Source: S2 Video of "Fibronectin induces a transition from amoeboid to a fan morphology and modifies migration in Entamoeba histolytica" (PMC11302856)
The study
The authors film live trophozoites (the motile form of this human intestinal parasite) on non-coated glass or on glass coated with fibronectin, a tissue component. They measure adhesion, cell shape, migration and intracellular mechanics, and test cytoskeleton inhibitors.

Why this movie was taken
It is the tracking example for the fibronectin substrate (label at top left); no inhibitor is mentioned. Wild-type strain HM-1:IMSS cells were loaded with a red Cell Tracker dye, shown here in grey, which marks the whole cell. Spinning-disk confocal, apparently the 10x objective. Cells were segmented with Active Contours and their paths drawn as coloured lines with Track Manager in Icy; the paper does not explain the line colours or the small yellow circles. Single panel. One image every 300 ms, for 3 min (figure legend) or 4 min (Methods); no clock is printed. The caption gives 15 frames/s. Scale bar 5 µm.

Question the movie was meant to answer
How do the trophozoites move on fibronectin, and how does each cell's direction of travel relate to the long axis of its body?

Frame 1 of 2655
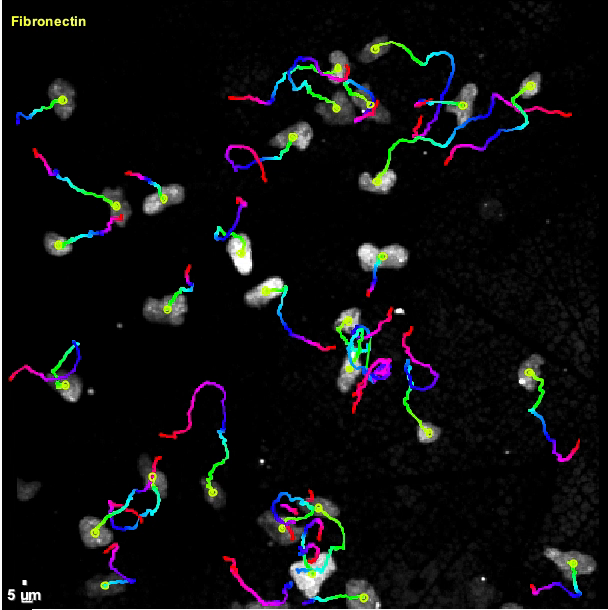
These are *Entamoeba histolytica* trophozoites, single-celled parasites that crawl without cilia or flagella. In other work, myosin II contracts the cortical actin and pressurises the cytoplasm, the membrane bulges forward as blebs or lobes, and actin rebuilds beneath it while the rear retracts. Fibronectin adds a ligand: trophozoites are known to bind it through a β1-integrin-like receptor and to assemble actin-rich adhesions on it. Adhesion could supply traction, but it could also hold parts of the cell back and spread it sideways. The experiment asks which way the body points as it travels.

At the start, the cells are mostly dispersed, with a few close neighbours, and they have no common orientation or shape. Some are compact, some are rods, and several are bent or two-lobed, as expected if cells are extending in more than one direction or are held at separate sites, though adhesions are not labelled. The whole-cell dye shows outlines, not actin, so brightness probably reflects dye load and thickness.

One frame cannot show motion, but the paths appear to be drawn in advance, with circles at the current positions. If so, several cells, including the two-lobed one near the centre, will leave across their long axis, while others start closer to it. The paths head in all directions and some loop, giving no sign of a shared cue.

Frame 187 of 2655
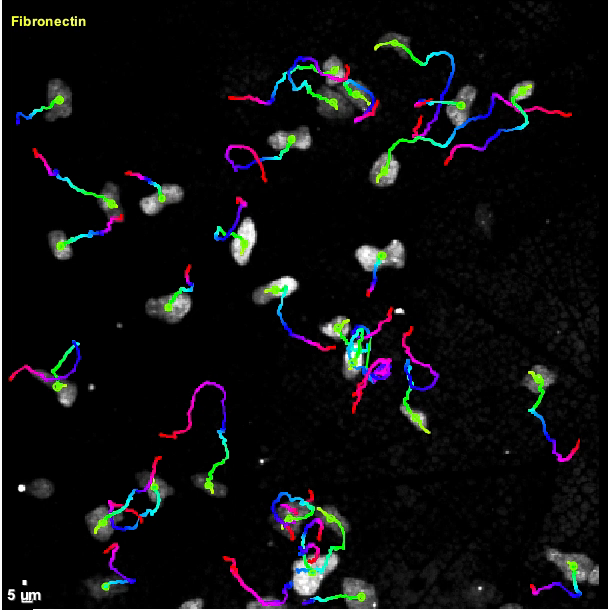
The trophozoites have started to crawl, and those that travel furthest tend to be rods pointing along their route. Each circle has advanced along its line, confirming that the paths are drawn in advance. The compact cell right of centre has stretched into a narrow body along its path, and the bent cell in the upper middle has straightened from lying across its path to lying along it. For such cells, the crosswise posture was temporary.

The bright rod left of centre pushes out a narrow lobe that then widens to full body width, tilting the cell. This fits pressure-driven protrusion followed by cytoplasmic inflow, though neither actin nor pressure is visible.

The two-lobed cell near the centre remodels one lobe but hardly moves, and a neighbour above it has become two-lobed, also with little displacement. Probably the lobes compete, or fibronectin adhesions hold both ends, so shape change is not converted into travel.

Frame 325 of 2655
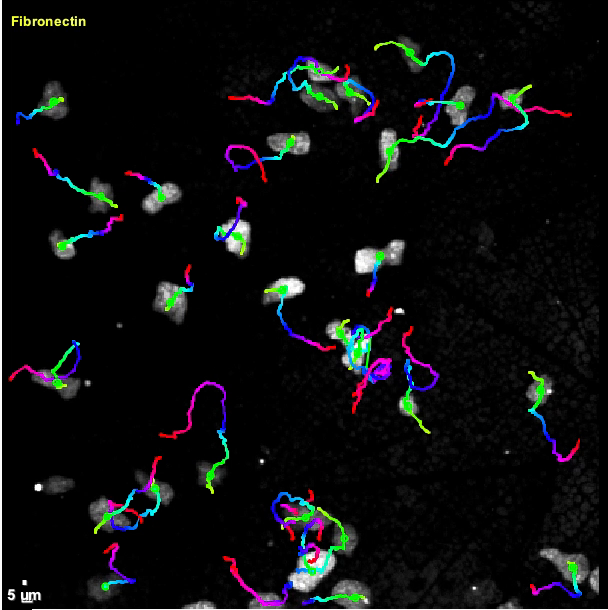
The trophozoites repeatedly rebuild their front and rear, so body axis and direction of travel match only for part of a cycle. The bright rod left of centre pushes a small lobe from its forward flank, then widens into a squat cell as its path bends toward that side. A new bleb-like front has probably opened in weakened cortex, redirecting flow across the old axis, although actin is not visible.

Two neighbours show opposite phases. The ovoid cell below the upper right group lengthens into a rod as it advances, whereas the narrow cell right of centre shortens while moving on, as expected if its rear catches up. This qualifies my link between rods and travel: elongation is transient and not needed continuously.

The two-lobed cell near the centre squares off one lobe but hardly moves. The waisted cell above it fills in, also nearly in place. Unresolved polarity or persistent fibronectin adhesion could explain both.

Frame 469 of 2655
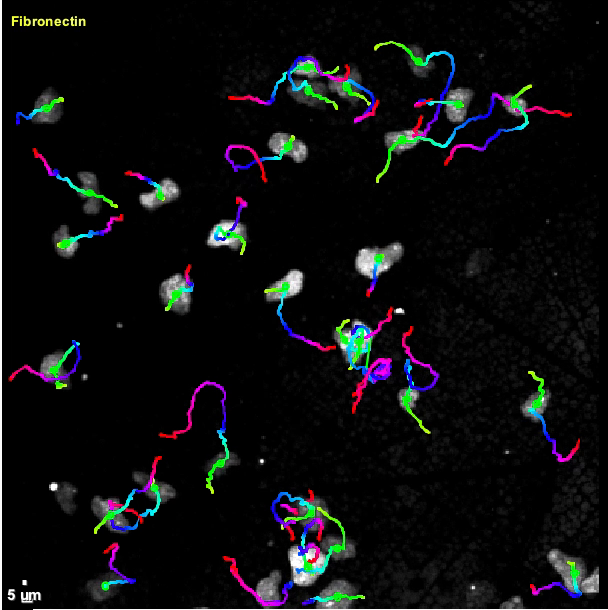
The trophozoites turn by opening a new front and letting the body follow, so the long axis can lag behind the direction of travel. The rod below the upper right group shows this best: it swells on one side near its leading end, extends a lobe there, then draws its old rear in, ending roughly perpendicular to its earlier posture and aligned with its bending path. Local cortical weakening with pressure-driven cytoplasmic flow would fit.

The bright cell left of centre first becomes angular, then spreads a lobe toward its next path segment and shifts that way. At the far left, a waisted cell advances across its long axis, with a lobe on either side of its path, so crosswise posture does not always prevent travel.

The two-lobed cell near the centre fills its waist and thin lobe, probably by cytoplasmic inflow, but hardly moves. Its ends stay apart, so fibronectin adhesion remains possible, though unproven.

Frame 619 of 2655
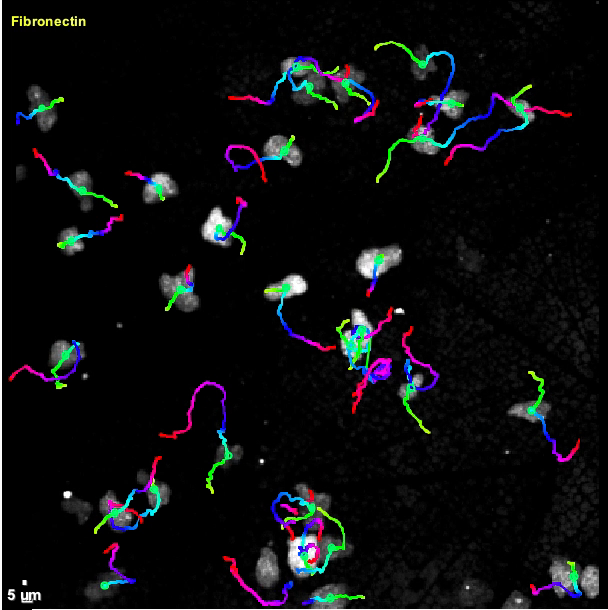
The trophozoites create crosswise postures by pushing new lobes from their sides. The cell at the right margin, which lay along its path, sends out a tapering process across it. The tip reaches ground the cell had not occupied, so this is active protrusion rather than a rear left stuck to fibronectin, although adhesion could still keep it extended.

The upper-left cell also spreads into two lobes across its route while creeping forward. The cell below the bright left-of-centre cell becomes multilobed and shifts only slightly, as if several weak cortical sites share the cytoplasmic flow. The bright cell squares up, then extends a lobe its coming path will not follow, so a lobe need not become the lasting front.

By contrast, the lower far-left cell stretches along its route, advances and rounds up, and the rod below the upper right group compacts as it moves on. The two-lobed cell near the centre still barely travels.

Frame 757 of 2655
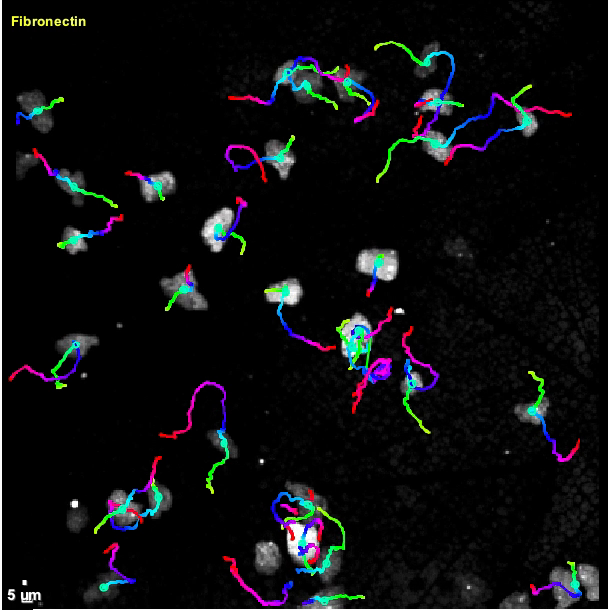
The trophozoites are sorting their trial lobes: some become fronts and carry the body along, others are refilled or withdrawn with little gain. The dim cell left of the bright left-of-centre cell swings from lying across its route to lying along it while advancing, and an oval cell in the upper right group glides along its long axis. Sustained cytoplasmic flow into one front would explain both.

The right-margin cell partly draws in its sideways process and thickens without following it, so any adhesion there was releasable. The lower far-left cell moves on, then stretches a tapering lobe beyond the point where its path will turn; this front will probably be abandoned too.

Shape change still need not produce travel. The bright cell narrows into a tilted rod nearly in place, and the multilobed cell below it sharpens into three points. The two-lobed cell near the centre shortens, bringing its ends closer, which weakens the idea of lasting fibronectin anchorage at both ends.

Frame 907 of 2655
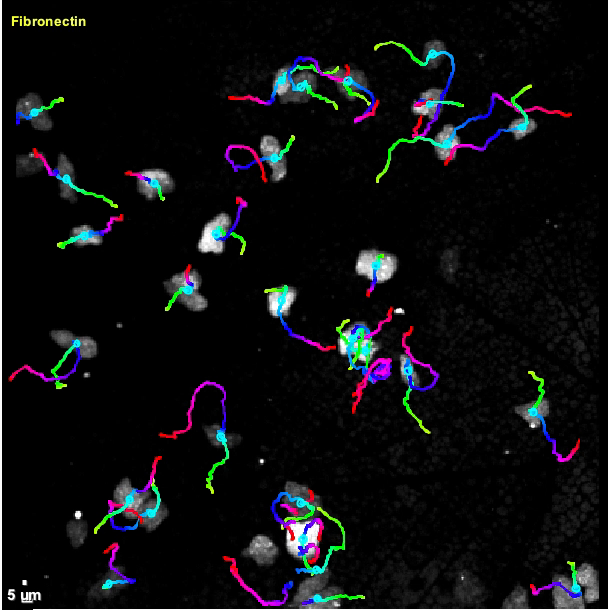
The trophozoites are turning in two ways: by swinging the body onto a new heading, or by pushing opposed lobes across the route. The bright cell left of the two-lobed central one was lying along its old leg; it bulges on the side facing its next leg, then draws in the other flank until it is a tapered body along the new direction. The cell at the far right of the upper right group likewise swings at its bend. Probably cytoplasm is pumped into one new front while the cortex elsewhere contracts.

The cell above the bright left-of-centre one instead becomes a waisted, crosswise dumbbell while its centre creeps forward. The lower far-left cell also forms two lobes near its turning point. I expected its tapering lobe to be abandoned, but it has rounded and filled, so the choice of front seems still open.

The multilobed cell withdraws one of its three points, leaving two lobes with little travel. The two-lobed central cell merely remodels its outline nearly in place.

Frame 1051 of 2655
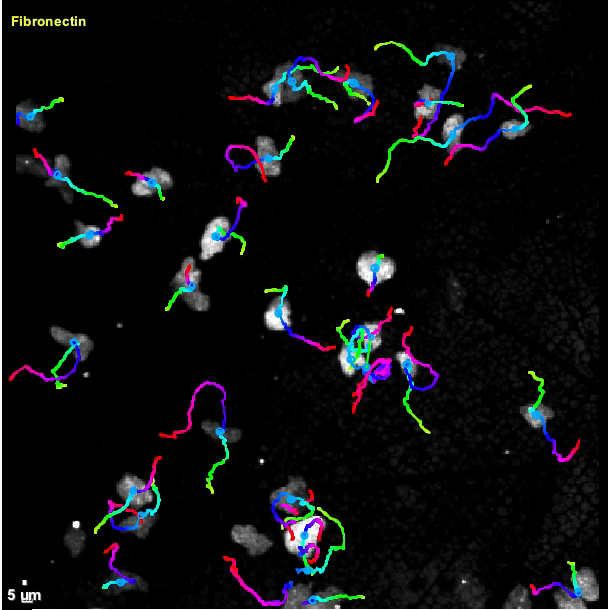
The trophozoites advance in two ways over this interval, head-on and broadside. The waisted cell in the upper middle fills its waist to become a thick rod, yet its centre keeps moving at right angles to that rod. The slim cell at the far left also advances across its length, pushing out a lobe beside its path. Broadside travel may come from protrusion along one whole flank, or from opposed lobes whose sideways pushes cancel.

By contrast, the untracked round cell near the bottom stretches into a rod and shifts along it, and the far-left cell below the slim one shortens as its rear catches up. The bright cell left of the two-lobed central one follows its new heading, but bulges on the flank away from its coming bend, another probable failed front.

The central cell rounds into a notched body and creeps slightly, further weakening two-ended anchorage. Below it, two overlapping cells slide partly apart, so their contact is not a lasting attachment.

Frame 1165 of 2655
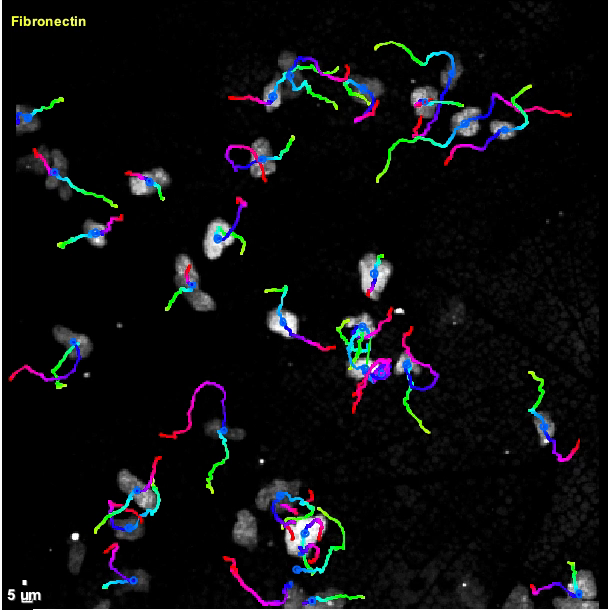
The two-lobed cell near the centre is breaking its stalemate by opening a third front between its old lobes. It extends a tapering lobe crosswise to the line joining them, and the lobes draw closer at the rear as the cell lengthens along its path. Cytoplasm is probably being driven into one front while contractile cortex squeezes behind. Its centre has moved only slightly, but the change favours unresolved polarity over two-ended fibronectin anchorage.

Other cells also align with their routes. The bright cell to its left turns the bend and stretches along its new leg; its earlier bulge ends up toward the rear, fitting a failed front. The right-margin cell withdraws its side lobes, becomes a slim rod and advances. In the upper right group, however, a rod travels across its axis while broadening.

The waisted upper-middle cell still creeps broadside and regains a notch, so filling its waist did not realign it. The overlapping cells below the central one separate further.

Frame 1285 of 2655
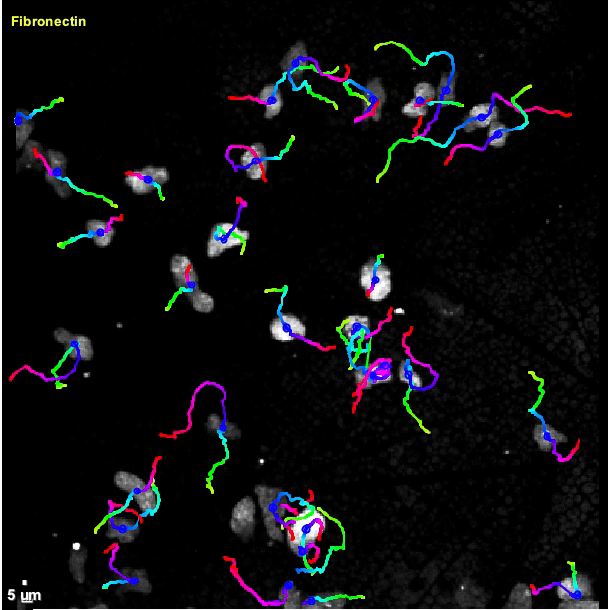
The two-lobed cell near the centre resolves its competing lobes into one body. Its tapered front fills as the old rear lobes merge, leaving a compact oval that has crept a little way along its path. Cytoplasm has probably flowed into the third front while the rear cortex contracted. This supports unresolved polarity over lasting two-ended fibronectin anchorage, although losing the lobes has not yet brought fast travel.

Its bright neighbour swings its long axis round as it follows the bend. In the upper middle, a dim cell turns from lying sideways to nearly perpendicular to that as its path bends, so the body follows the new front.

Other cells lose alignment. The right-margin cell advances but broadens from a slim rod with a side lobe, and the bright cell left of centre sprouts a flank lobe with little displacement. The multilobed cell below it is now a long dumbbell, more than three times longer than wide. It narrows its waist and hardly moves, although it lies only about 20–25° from the direction its path takes next, so its stall is not explained by a crosswise posture. In the upper right group, two cells travelling in opposite directions come into near contact.

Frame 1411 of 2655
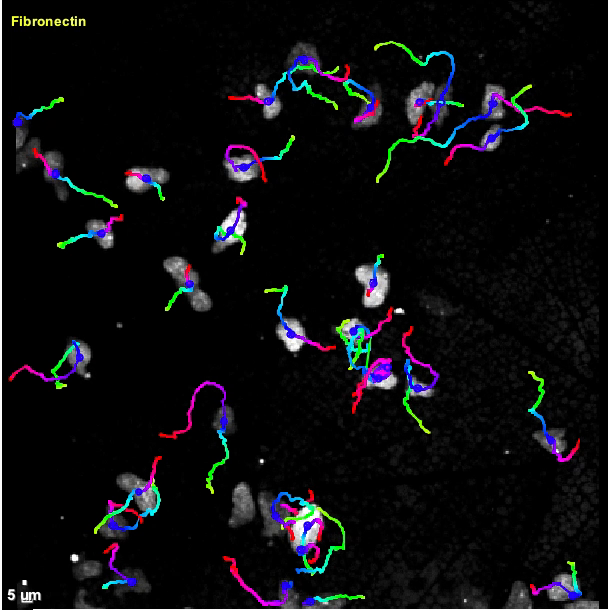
The two-lobed cell near the centre loses its single-body state: the compact oval first tapers at its rear, then pushes a rounded lobe from one flank and becomes notched, with hardly any displacement. The resolution I described earlier was therefore brief. Probably its cortex yields at a new site before one front can dominate, so anchorage is not needed to explain the stall.

Other trophozoites commit. The bright cell left of centre absorbs its flank lobe and stretches into a rod along its route as it advances. The lower far-left cell draws in its side lobe and follows its bend as a compact body, and the dim cell above the bottom cluster turns from crosswise to lengthwise. Sustained cytoplasmic flow into one front would explain all three. The central cell's bright neighbour aligns, then swings off its heading.

The dumbbell remains stalled, a long body lying oblique to the short path ahead of it. In the upper right group, the two converging cells pass and separate, each continuing along its path, so their encounter causes neither lasting adhesion nor obvious reversal.

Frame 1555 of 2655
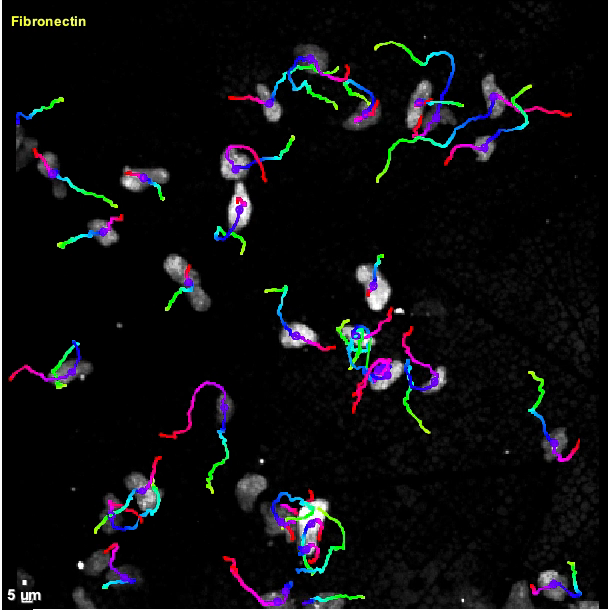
The trophozoites mostly commit to one front in this interval, and their bodies align with the route as they do. The bright cell left of centre keeps its polarity: it draws in its rear, slides forward as a rod and finally narrows its front into a tip that nearly meets the cell above. That tip already reaches beyond the end of its path, so it will probably not become a lasting front.

Two others realign differently. The central cell's bright neighbour, lying across its route, first rounds up and then tapers toward its next leg, as if the old polarity were erased before a new front formed. The lower far-left cell stretches along its new leg. The bent cell below the central group extends a lobe, then swings upward round its bend.

The central cell fills a second small notch and deepens its waist, still nearly in place, and the long dumbbell stays stalled oblique to its path. Cytoplasm probably keeps moving between lobes without one winning.

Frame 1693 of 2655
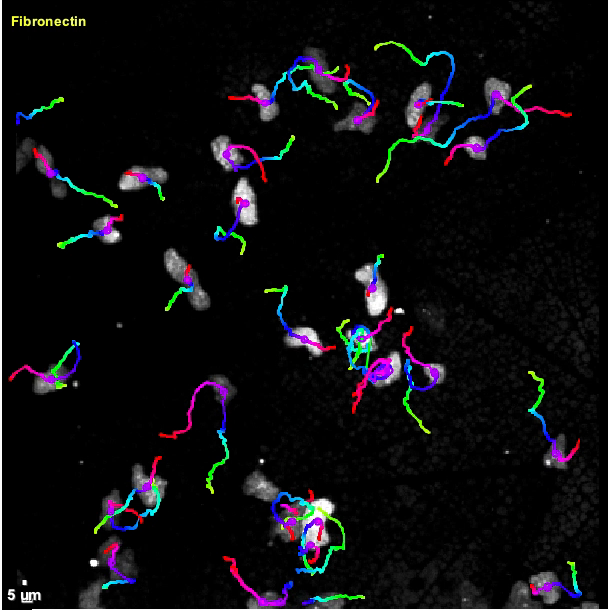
The trophozoites that hold one front through this interval make most of the ground. The lower far-left cell glides down its leg, compacting as its rear catches up and then stretching lengthwise again before the interval ends, so one advance contains a whole shortening and lengthening cycle. The dim cell above the bottom cluster climbs lengthwise, then pushes out a lobe and swings across as its path hooks over, so the body again follows a new front. The central cell's bright neighbour stretches and narrows along the leg toward which it had tapered.

The bright cell left of centre tests two sites in succession. Its forward tip is drawn back, as expected for a failed front; a small lobe then bulges from its flank and is soon filled as the body broadens, and the cell ends as a tilted rod displaced slightly toward that side. Probably brief cortical yielding let cytoplasm in, then the cortex closed round it. Its neighbour above elongates as it rounds its bend.

The central cell keeps its waist nearly in place, while a curved cell below it pivots round one spot, turning more than it travels. The dumbbell stretches and thins but hardly moves and stays oblique to its path, so elongation alone does not produce travel.

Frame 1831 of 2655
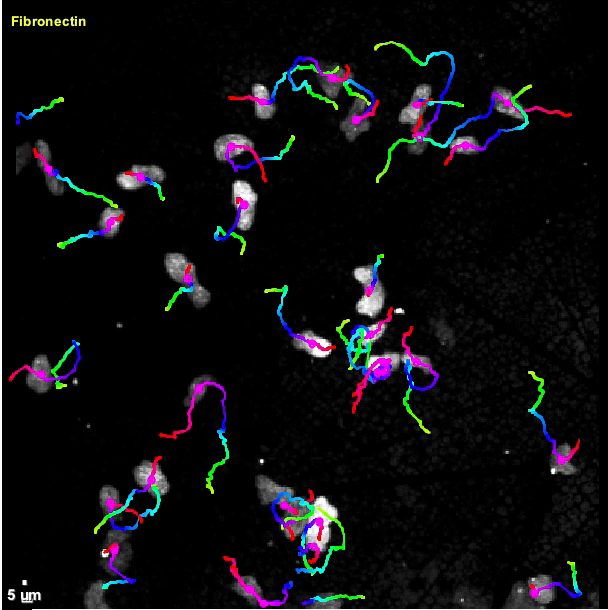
The trophozoites that travel here are mostly re-establishing one axis after a turn. The dim cell above the bottom cluster, last seen lying across its hooked path, rounds the bend and points its body down the new leg. The cell above the bright left-of-centre one changes from upright to broad and sideways as its path curves over. In the upper right group, two cells stretch along their routes, and the central cell's bright neighbour keeps gliding lengthwise. Sustained cytoplasmic flow into one front would explain these.

The lower far-left cell advances but ends as a body lying across its route, so forward travel can outlast alignment.

The central cell pushes its lower lobe sideways, then rounds it up again, deepening its notch with little displacement. The dumbbell pinches from a thin rod back into two unequal lobes and stays stalled. The bright left-of-centre cell also bends nearly in place. Probably cytoplasm shifts between their lobes without either becoming a lasting front.

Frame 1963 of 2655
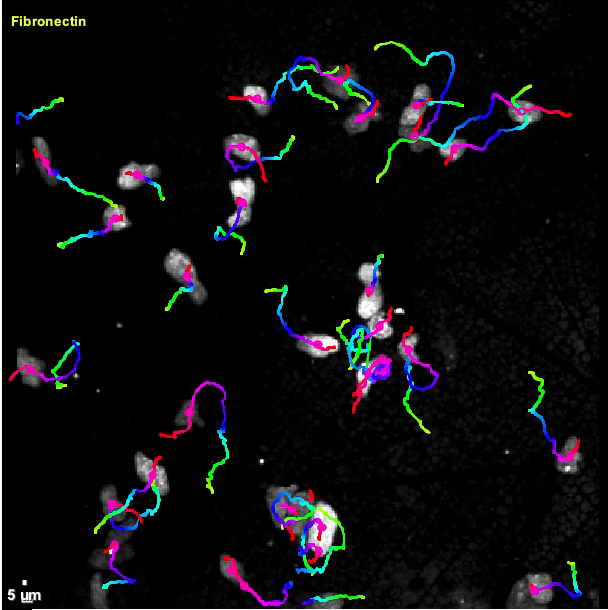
The trophozoites are retiring old axes as often as they extend new ones, and several advance while shortening. The crosswise rod in the upper middle rounds up as it creeps on, and in the upper right group a stretched cell compacts as its rear catches up. Contraction of the rear cortex probably drives this, erasing the old polarity before a new front dominates. The right-margin cell goes from squat and lobed to upright as it rounds its bend, and the bent cell below the central group swings upright as it moves up. The cell at the bottom makes the clearest lengthwise run.

The central cell narrows its waist and brings its upper lobe over the lower one. Its two ends now line up roughly with its path, yet it barely moves, so alignment alone does not produce travel either. The bright left-of-centre cell also turns from a bent rod into two unequal lobes in place, probably by shifting cytoplasm between them. The dumbbell stays stalled.

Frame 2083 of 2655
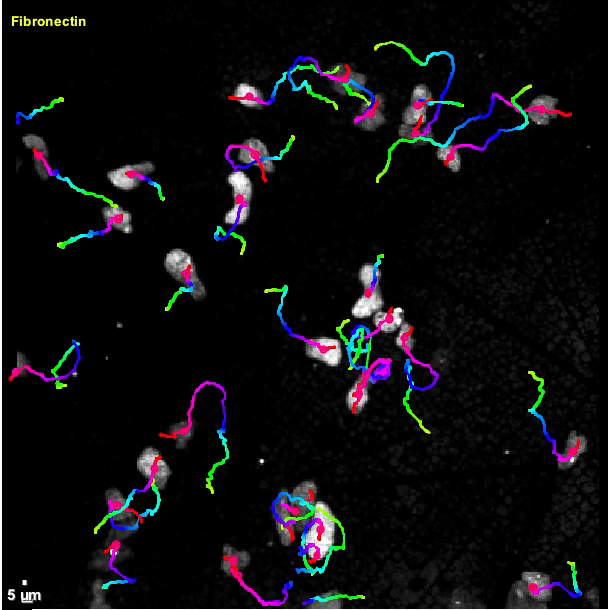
The trophozoites show both the start and the end of committed runs. Below the central cell, the one that had curled its bent body round a single spot now leaves it, sliding lengthwise as a filled rod, as expected once one front captures the cytoplasmic flow. The other cell of that once-overlapping pair has come up against the central cell's lower lobe. The cell above the bright left-of-centre one rounds its bend and moves down the new leg, and in the upper right group one cell advances as a compact body. The lower far-left cell is carried partly out of the field.

Other cells lose their shape as runners. The central cell's bright neighbour bulges from its flank, becomes squat and then wedge-shaped, yet still moves on about as far as before, so losing the rod shape has not stopped it. The bottom cell's front spreads into lobes across its route, so its clear lengthwise run was also temporary. Probably new cortical sites yield and split the flow.

The central cell spreads its lower lobe sideways behind its waist, and the bright left-of-centre cell evens its two lobes into a curved rod, both nearly in place. The dumbbell gathers volume in its upper lobe, perhaps the beginning of one end winning, but it has barely shifted.

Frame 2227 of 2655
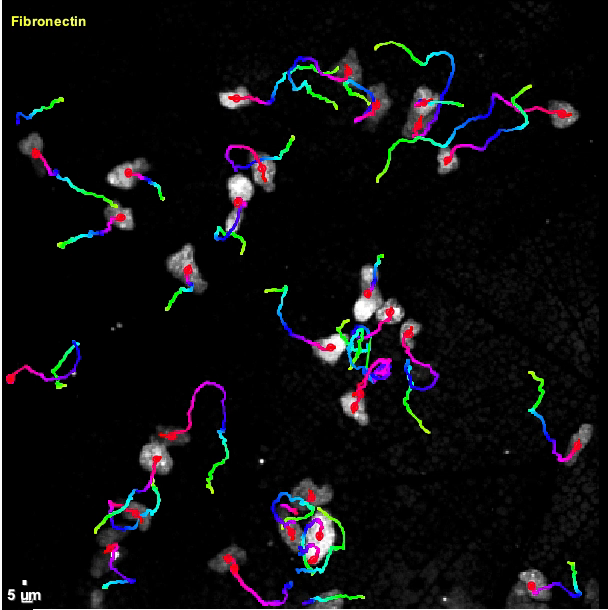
The trophozoites show most clearly here that cytoplasm can be moved within a cell without moving the cell. The bright left-of-centre cell partly empties its lower lobe into its upper one: within about 10 s the lower lobe's share of the dye signal falls from about 40% to a quarter and the waist pinches almost shut. The even curved rod becomes a round head with a thin tail, while its centre barely shifts. Contraction at the lower end probably drives the flow, although myosin and pressure are not visible. The tail could be held by fibronectin or simply not yet drawn in. The dumbbell's fuller upper lobe spreads into angular corners with only slight creep, so that end has not clearly won. The central cell rounds its lower lobe, also in place.

Others convert shape into travel. The cell above the bright one finishes its turn, changing from crescent to rod along its new leg, and the right-margin cell slims along its path. The far-right cell of the upper right group, however, advances while compact. Below the central cell, the rod that had just broken away from its turning point slows and bends into lobes, so its committed run was brief.

